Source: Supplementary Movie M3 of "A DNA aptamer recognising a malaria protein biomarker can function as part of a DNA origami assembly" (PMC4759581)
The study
The authors build flat rectangular DNA origami tiles, about 90 × 60 nm, from M13 single-stranded DNA and short staple strands. Twelve staples are extended with a 20-thymidine linker and a DNA aptamer selected against Plasmodium falciparum lactate dehydrogenase (PfLDH), placed in a line along one edge. They use atomic force microscopy (AFM) to study the tiles with and without the protein.

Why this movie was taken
It is one of two high-speed AFM movies of modified origami without protein bound, for comparison with movies with PfLDH bound. No cells are present and there is no fluorescence: colour shows height, brighter being higher. Single panel; axes in nm, field about 400 × 400 nm. Printed clock 0 to 21 s, 22 frames, about 1 s apart. The paper does not say whether any protein was in the solution, or whether these tiles carry the extra index strands.

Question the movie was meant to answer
What do the aptamer-modified tiles look like under high-speed AFM without bound protein, and what, if anything, changes over seconds?

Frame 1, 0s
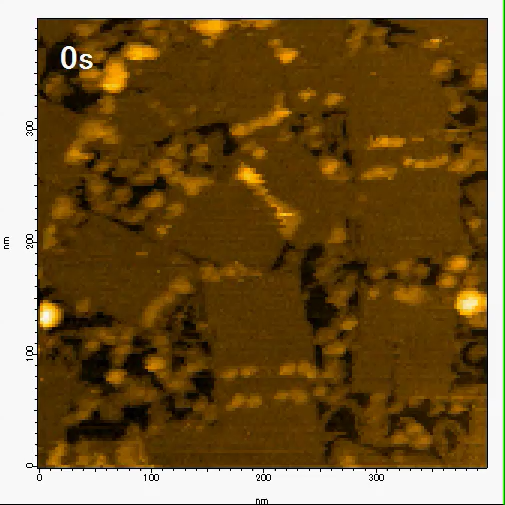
The system is a self-assembled DNA sheet built to display a protein-binding site. Staples fold the M13 strand into parallel, cross-linked double helices, forming a flat tile. Along one edge, twelve staples continue into a flexible 20-thymidine tether ending in a PfLDH aptamer, a single strand that folds into a shape the malarial enzyme fits. In AFM of this kind, divalent cations usually hold the DNA on mica while the tip scans. This movie asks how the tiles and their aptamers look and move without bound PfLDH, as a baseline for the bound state.

At 0 s the tiles are intact and crowded into a near-continuous single layer, their smooth faces standing above darker gaps that are probably bare mica. Raised, broken rows run along several tile borders, most likely the aptamers and linkers. In two places rows lie parallel, about 25 nm apart, as if neighbouring tiles had their aptamer edges facing each other. The rows merge into patches rather than twelve separate dots, as expected if tethered strands bunch together or move during scanning. Rounded material in the gaps may be excess staples or incomplete tiles. Two much taller particles cannot be identified by height alone, so bound PfLDH should not be inferred from them.

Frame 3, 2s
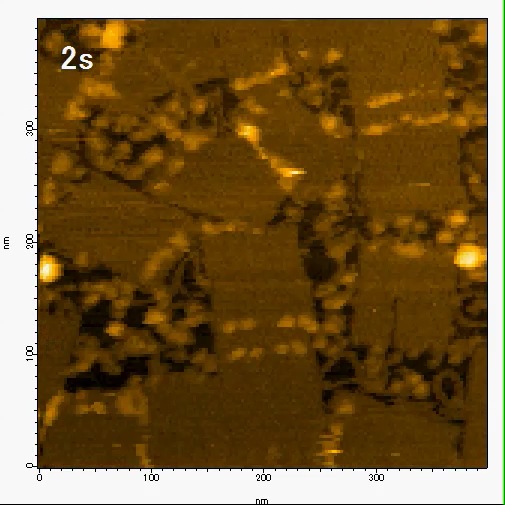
The tiles hold their arrangement over these two seconds, while the tethered strands at their edges change only slightly. Between 1 and 2 s every tile, gap and tall particle moves together by about 40 nm, so this is a shift of the scan area, not tiles sliding on the mica. Allowing for it, neighbouring tiles keep their contacts and angles, as expected if the surface and close packing hold them in place.

The lower facing pair of raised rows keeps its roughly 25 nm spacing, and each row stays split into two groups around a central break. A break that persists in both rows could be fixed by where the extended staples leave the tile, but tethers bunching toward the two ends of a row would look the same over so short a time. The diagonal row changes outline at its ends, where short streaks come and go, probably from flexible strands moving under the tip, though scanning noise could do the same. No particle visibly attaches to or leaves a row.

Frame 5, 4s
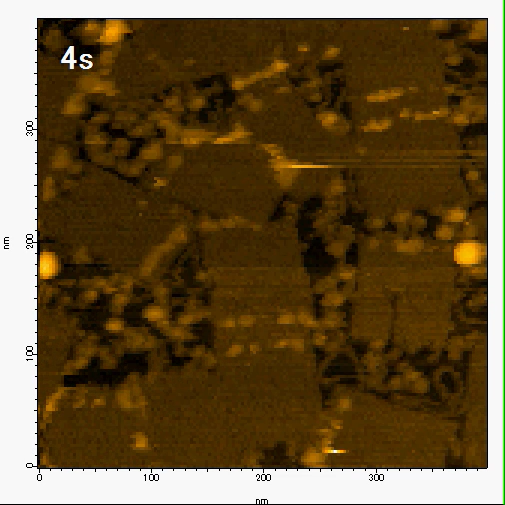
One crowded border reorganises between 3 and 4 s, while most tiles hold still. The diagonal row of raised strands loses its tall upper knob and becomes discontinuous, and a raised band now runs from the upper part of the row back toward the neighbouring debris-filled gap. The row's lower end and the dark gap at that corner of the tile, which the tip reads earlier in the same scan, look much as they did at 3 s; only the part read later has shifted. This half-old, half-new picture suggests that the tile turned or bent while it was being scanned, carrying its strands with it, so packing and adhesion do not fix every tile as firmly as I implied earlier. The narrow seam below the tile stays open; it only looks fainter because the whole scan is darker.

The cause could be thermal motion of a weakly held tile or a push from the tip. The long streak from the row's lower end, along the scan direction, shows that the tip was disturbing strands here in the same scan, but it does not prove that the tip moved the tile. The lower facing rows keep their spacing and central break, and both tall particles stay put, so there is no sign of binding.

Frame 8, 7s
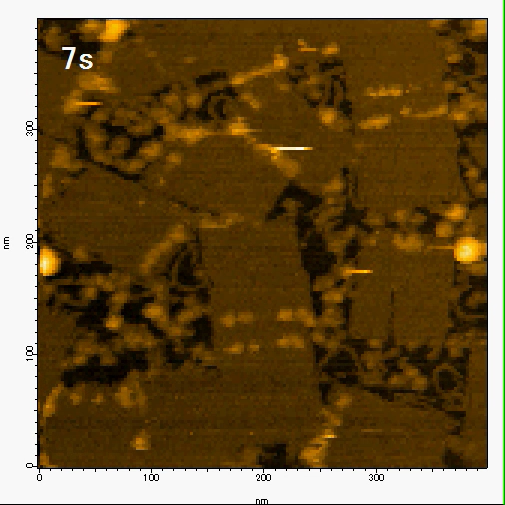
The displaced tile comes to rest in a new orientation. By 5 s its diagonal row of strands is continuous again but lies about 13 degrees away from its earlier direction, and it keeps that angle through 7 s. The tile's lower corner has pulled away from the neighbours below: the small corner gap seen at 3 s, about 350 square nm, becomes a bent gap of about 600-700 square nm and then changes little. The corner was probably read before the tile moved in the 4 s scan, so the row and the corner can belong to one movement. The narrow seam farther along the same border hardly changes, so the tile turned only slightly about that side, or bent. One quick step followed by rest suggests that the tile slipped, then was held again by the mica and its neighbours; thermal motion or a push from the tip could have caused it.

The row's earlier breakup was therefore probably motion during scanning, not strand loss. Bright streaks recur along this row at changing positions, as expected if loosely tethered strands are dragged or knocked by the tip. The lower facing rows keep their central break and spacing, and no lasting new particle appears on them.

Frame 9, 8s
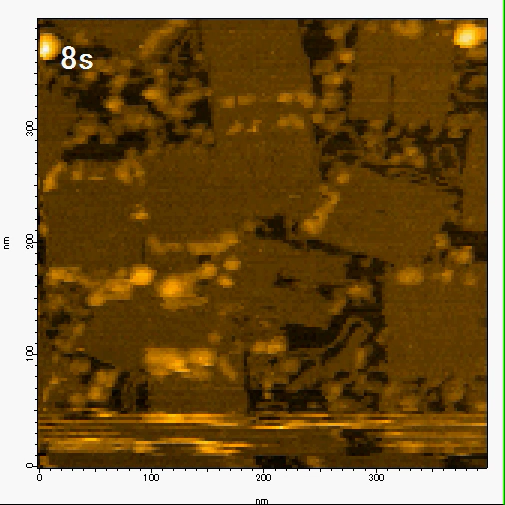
The tiles did not visibly rearrange over this second. The microscope jumped to a neighbouring patch about 190 nm away, and the streaked strip is probably where the scan area moved mid-frame, so it should not be read as strand motion. In the overlap, the facing rows keep their spacing and central break, and both tall particles stay put relative to them; only small strand outlines flicker. The tile that slipped has left the view, so whether it stays in place can no longer be tested.

The new patch shows the same crowded packing, but its tethered strands look more varied. One row is split near its middle, which fits an anchoring feature, whereas others form broad, taller clumps between tiles. Strands from adjoining edges may be bunching or overlapping there, though trapped excess DNA, or protein if any was present, could look similar. A bent, rod-like structure in a gap is probably loose or incompletely folded DNA. Because these features were already present on arrival, they show variation between tiles rather than binding.

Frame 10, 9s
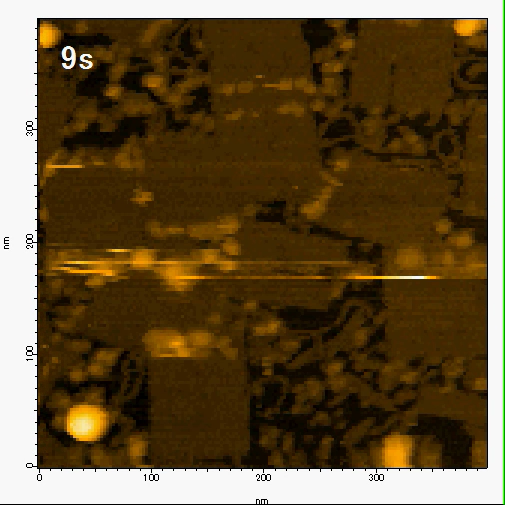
The tiles stay where they were, while the strands between them remain the mobile part of the system. The whole view is offset by roughly 12-20 nm, most likely drift, yet neighbouring tiles keep their contacts and angles. The facing rows keep their spacing, but a thin streak now crosses part of the upper row's central break, probably a strand dragged by the tip. That break may mark an anchoring feature, but it is not always empty.

In the crowded border lower down, the broad clump loses much of its sideways shelf and looks narrower. Loosely held strands may have been swept aside, but streaks cross the same border and run over neighbouring tiles, so tip disturbance could also explain it. The next row below keeps its clumped form.

The clean scan now shows a smooth sheet below that row and two tall particles. Streaks hid this strip before, so these particles cannot be counted as arrivals or bound PfLDH.

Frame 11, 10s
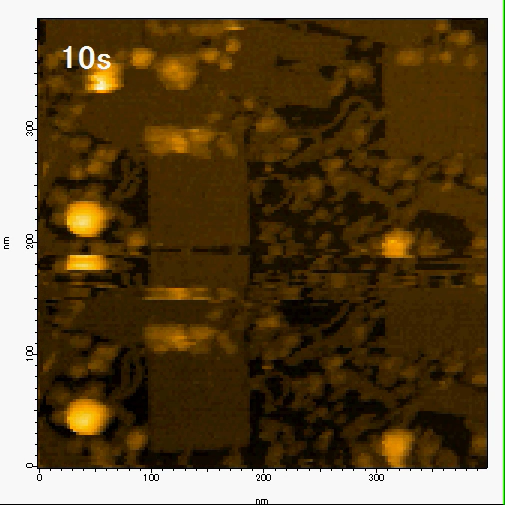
The tiles again keep their arrangement; the microscope moved about 180 nm partway through this scan, so one patch appears twice. The repeated tile, bent DNA and two tall particles are not copies or new arrivals. Because the doubled view samples the same molecules twice within about a second, it is a useful test: the broad clump along the repeated tile's edge keeps its outline and side lobe in both passes. Its strands are probably held together by overlap or entanglement, although protein bridging cannot be excluded.

The crowded border above is less settled. Its other clump looks rounder now that the streaks have gone, so part of its earlier ragged shape was tip disturbance. A taller object appears farther along this border, where there were only streaks and a low patch at 9 s. Its lower side is cut off straight along the scan direction, which suggests loose DNA or another particle that moved during imaging. It must persist before it could count as attachment.

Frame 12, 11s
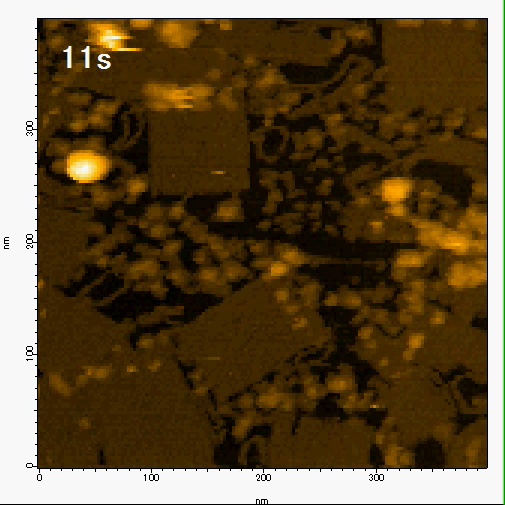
The tiles stay in place, and their tethered strands remain the loosest part. The view has moved again, so the doubled patch is single and new ground appears below. The broad clump keeps its side lobe in a third pass, with short streaks only within it, so its strands shift under the tip but hold together. The tile below it has a clear opposite border with no comparable row, as expected if aptamers extend from one edge only.

The tall object on the upper border is still there, allowing for the shift, so it was not just a one-scan feature as I suspected. It stands on the site of a low knob at the end of a chain of clumps, and is far higher than the knob was at 8 s, close to the height of the tall particles lying free between tiles. Something has therefore come to rest on this border and stayed for a second scan. It trails long streaks, suggesting that it is loosely held; whether it is bunched DNA, a contaminant or protein cannot be told from height.

In the new patch, one border carries small, separate knobs, probably less bunched strands, while another has a broad raised band. Rounded, rod-like and looped material between tiles is probably loose or incompletely folded DNA. This newly uncovered material does not count as arrival.

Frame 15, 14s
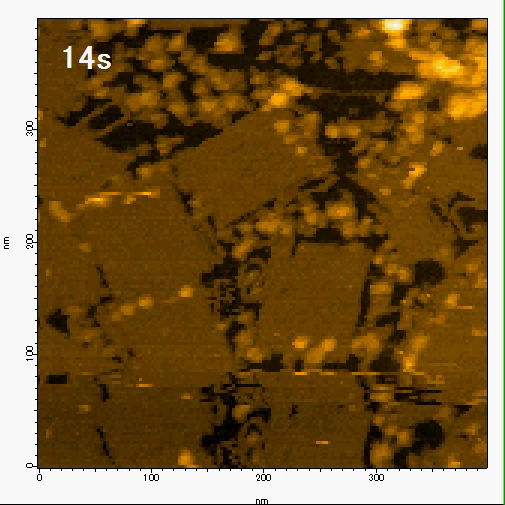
The tiles stay held in place while their strands flicker and recover. The row of small knobs on one tile's edge smears into a streak at 12 s, separates into knobs again at 13 s and is streaked again at 14 s. Tethered strands swept by the tip and then recoiling would do this; nothing appears to be lost.

The tall object on the upper border is still in place at 12 and 13 s, compact, almost streak-free and about 20-25 nm across. It has now been there in four successive scans, which weakens my suggestion that it is loosely held and makes it the one candidate so far for something that attached to a strand-bearing border. It leaves because the view moves, not because it is seen to detach, and its identity stays open.

By 14 s the view has moved about 145 nm partway through the scan, so the lowest strip repeats part of the tiles above it. The wider brightening probably reflects a rescaled height range once the tallest particles left, not added material. The tilted tile and its neighbours keep their angles and contacts. Newly visible borders carry rows of separate knobs, so bunching differs between tiles; on these borders nothing shows binding.

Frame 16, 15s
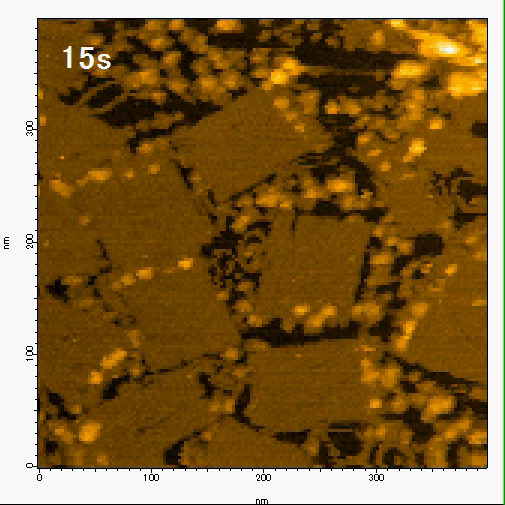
The tethered strands recover again while the tiles hold still. The edge row streaked at 14 s is back to separate knobs, its second recovery in three seconds. This strengthens the case that the tip sweeps the strands briefly without tearing them off. A ragged spot on another border also becomes a compact knob, and the tilted tile's edge resolves into a short line of knobs. By contrast, the row on the next border down keeps the same knobs and a wide gap, so not every row is equally disturbed.

Tiles keep their neighbours and angles. The central tile looks about 7 nm shorter than at 14 s, but this is not shrinking DNA: after the jump the view was still creeping, so features read early in the scan are displaced by about 30 nm and those read late by about 19 nm, which distorts the tile's apparent length. The repeated strip is gone, revealing another close-packed tile with knobs along one side, and looped material that is probably loose DNA. These were newly uncovered, and no protein arrival is evident.

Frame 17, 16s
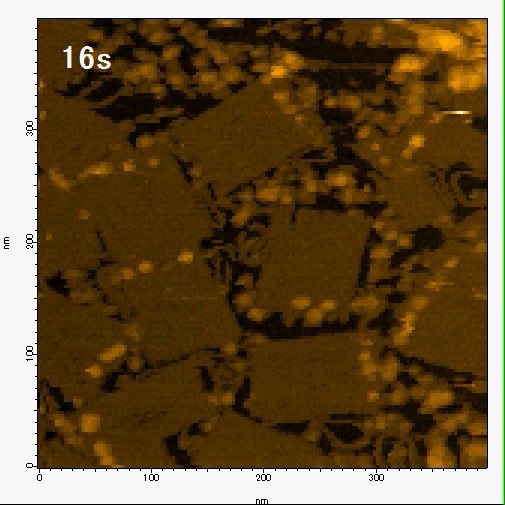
The tiles stay locked in their packing, and the clearest change is in one loosely held feature. A compact, isolated knob near a tile border becomes a ragged low patch, with a very tall streak beside it only one scan line thick. The tip probably caught and briefly lifted or dragged a tethered strand cluster or loose DNA. The next scans must show whether it recoils, as the swept row did earlier, or is lost. The lower signal elsewhere probably comes from the height scale stretching to include this spike, not from material leaving.

The central tile's lower row keeps its knobs, and the row left of it keeps its wide gap; these bunches are stable even though their strands are flexible. In the gap beside the central tile, looped material changes outline and a rounded patch becomes clearer, which fits unanchored DNA shifting on the mica. The general offset of about 4-9 nm is drift, and no lasting attachment is seen.

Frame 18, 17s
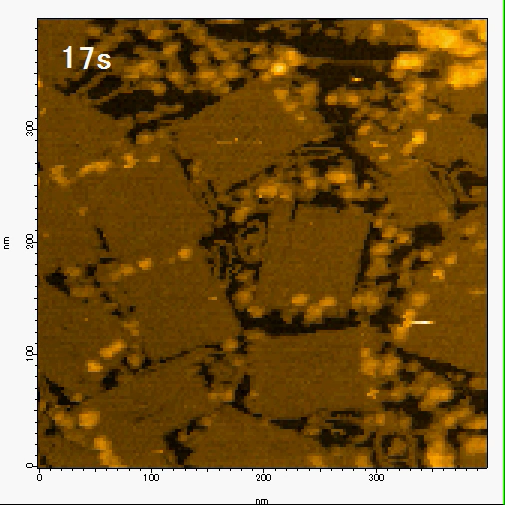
The strand cluster that the tip seemed to catch at 16 s has stayed on its tile border. The ragged patch is a small, compact knob again and the tall spike beside it is gone, so a brief drag and recoil now looks more likely than loss. Similar disturbance appears elsewhere: a new streak, one scan line thick, runs out from a strand row on the tile near the right border, and two nearby knobs farther up flatten into short streaks. On another border, ragged spots tighten back into knobs. Different strands are disturbed in each scan and then relax, as expected for flexible tethers without a firmly bound partner, though tip contact probably drives much of this.

The tiles keep their contacts and angles, and the central tile's row and its neighbour's wide gap persist. The loops in the gaps change outline slightly, probably loose DNA. The general rise in signal is probably height rescaling, and no lasting attachment is seen.

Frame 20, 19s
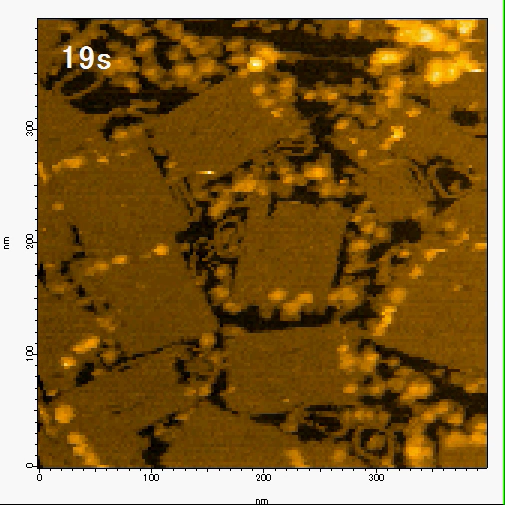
The tiles stay locked in place, and the disturbed strands recover again. By 18 s the streak running out from the strand row near the right border has gone, and the row remains a raised band at 19 s, so the tip displaced part of it without visibly removing it. The two flattened knobs farther up that tile are still ragged, with one drawn into a short streak at 19 s, so recovery is not equally quick everywhere. A new bright streak, one scan line thick, appears at the tilted tile's lower edge, probably from another brief tip contact.

The loose DNA behaves unevenly: loops beside the central tile break up and re-form, whereas a ring in a lower gap keeps its shape, perhaps because it is held to the mica at more points. The central tile's knobs and its neighbour's wide gap persist. The roughly 20 nm offset between 18 and 19 s is drift, and material at the newly exposed border is not arrival.

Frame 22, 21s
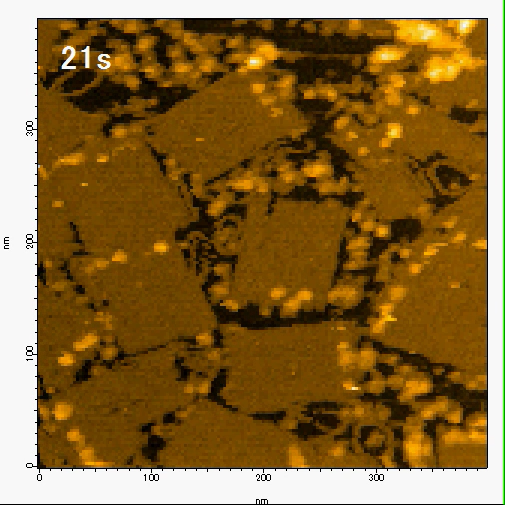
The tiles end the movie locked in their packing, while individual strand clusters are still being disturbed and recovering. The streak at the tilted tile's lower edge is gone by 20 s. On the tile near the right border, the two disturbed knobs become compact at 20 s, but one is drawn out again at 21 s, so recovery does not protect a cluster from the next tip pass. On the tile just below the central one, a small edge knob flattens at 20 s and carries a bright streak one scan line thick at 21 s. With no later scan, its recovery cannot be checked.

The central tile's knobs, its neighbour's wide gap and the ring of probable loose DNA all persist. As a baseline, this movie shows stable tiles with flexible, unevenly bunched edge strands. Knobs alone therefore cannot identify bound PfLDH, and because the tip drives much of the motion, flicker is not a clean measure of the strands' own movement.

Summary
Each tile is a folded DNA sheet: cross-linked helices keep it flat, while twelve aptamers on flexible 20-thymidine tethers extend from one edge. The tiles form a crowded layer on the surface, probably held to mica by divalent cations as in similar AFM work. From 0 to 7 s most tiles keep their contacts, and one facing pair of raised edge rows keeps a spacing of about 25 nm. The exception is one tile that slips during the 4 s scan: by 5 s its strand row has turned by about 13 degrees and the gap at its corner has nearly doubled, and it then rests through 7 s. The scan area jumps at 8, 10 and 14 s, so different tiles are sampled and no tile is followed throughout. A tall particle appears on one crowded, strand-bearing border at 10 s and is still there at 13 s, when the view moves away. Between 12 and 21 s the tile bodies hold still while edge knobs are drawn into streaks and often become compact again within one or two seconds. The probable loose DNA in the gaps changes more unevenly: some loops break and re-form, while one ring keeps its shape.

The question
Partly. Without identified protein, tiles appear as smooth, flat sheets with low, uneven raised features along some edges: split rows (0 and 7 s), broad clumps (11 s) or separate knobs (16 and 21 s). Over seconds, most tiles stay fixed, one slips (4-5 s), and strand clusters are disturbed and recover (12-21 s). Twelve separate aptamers are not resolved, and assigning the raised features to them is an inference from their edge position. The tip probably drives much of the flicker, and the view changes prevent long tracking. The particle that settles at 10-13 s is the only lasting attachment seen; it could be DNA, a contaminant or protein, so the movie is not a perfectly clean baseline. In a companion movie of a single tile, a tall round knob appears on the edge row between two scans and stays for over 40 scans; persistence and height are therefore more useful signs of a bound object than a knob alone, though neither identifies it.

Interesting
First, two facing rows share a central break and a 25 nm spacing through 7 s. In the single-tile companion movie the row stands about 13 nm inside the tile's end, so two tiles butted end to end would give this spacing without any contact between aptamers. Crowding or stacking of blunt helix ends, which joins other origami (PMC4560778), could hold them together. The break is less clearly structural: in a faster companion movie a similar row's break closes and reopens within seconds, so bunching contributes. Moving the extended staples, capping the helix ends and imaging sparse tiles would test this.

Second, bunching differs between edges: broad clumps at 11 s, separate knobs at 16 and 21 s. Missing extended staples, aptamer misfolding or strand entanglement could each reduce the sites available to PfLDH. The variation is clear, the cause a guess. Counting labelled strands per tile and varying linker length would help.

Third, one tile slips by 5 s and then rests, suggesting that adhesion is strong but not permanent. I am confident it moved, less so that the motion was thermal: high-speed AFM tips can break even biotin-streptavidin bonds on origami (PMC7496922). Varying tip force, scan rate and magnesium concentration would separate tip pushing from spontaneous release.

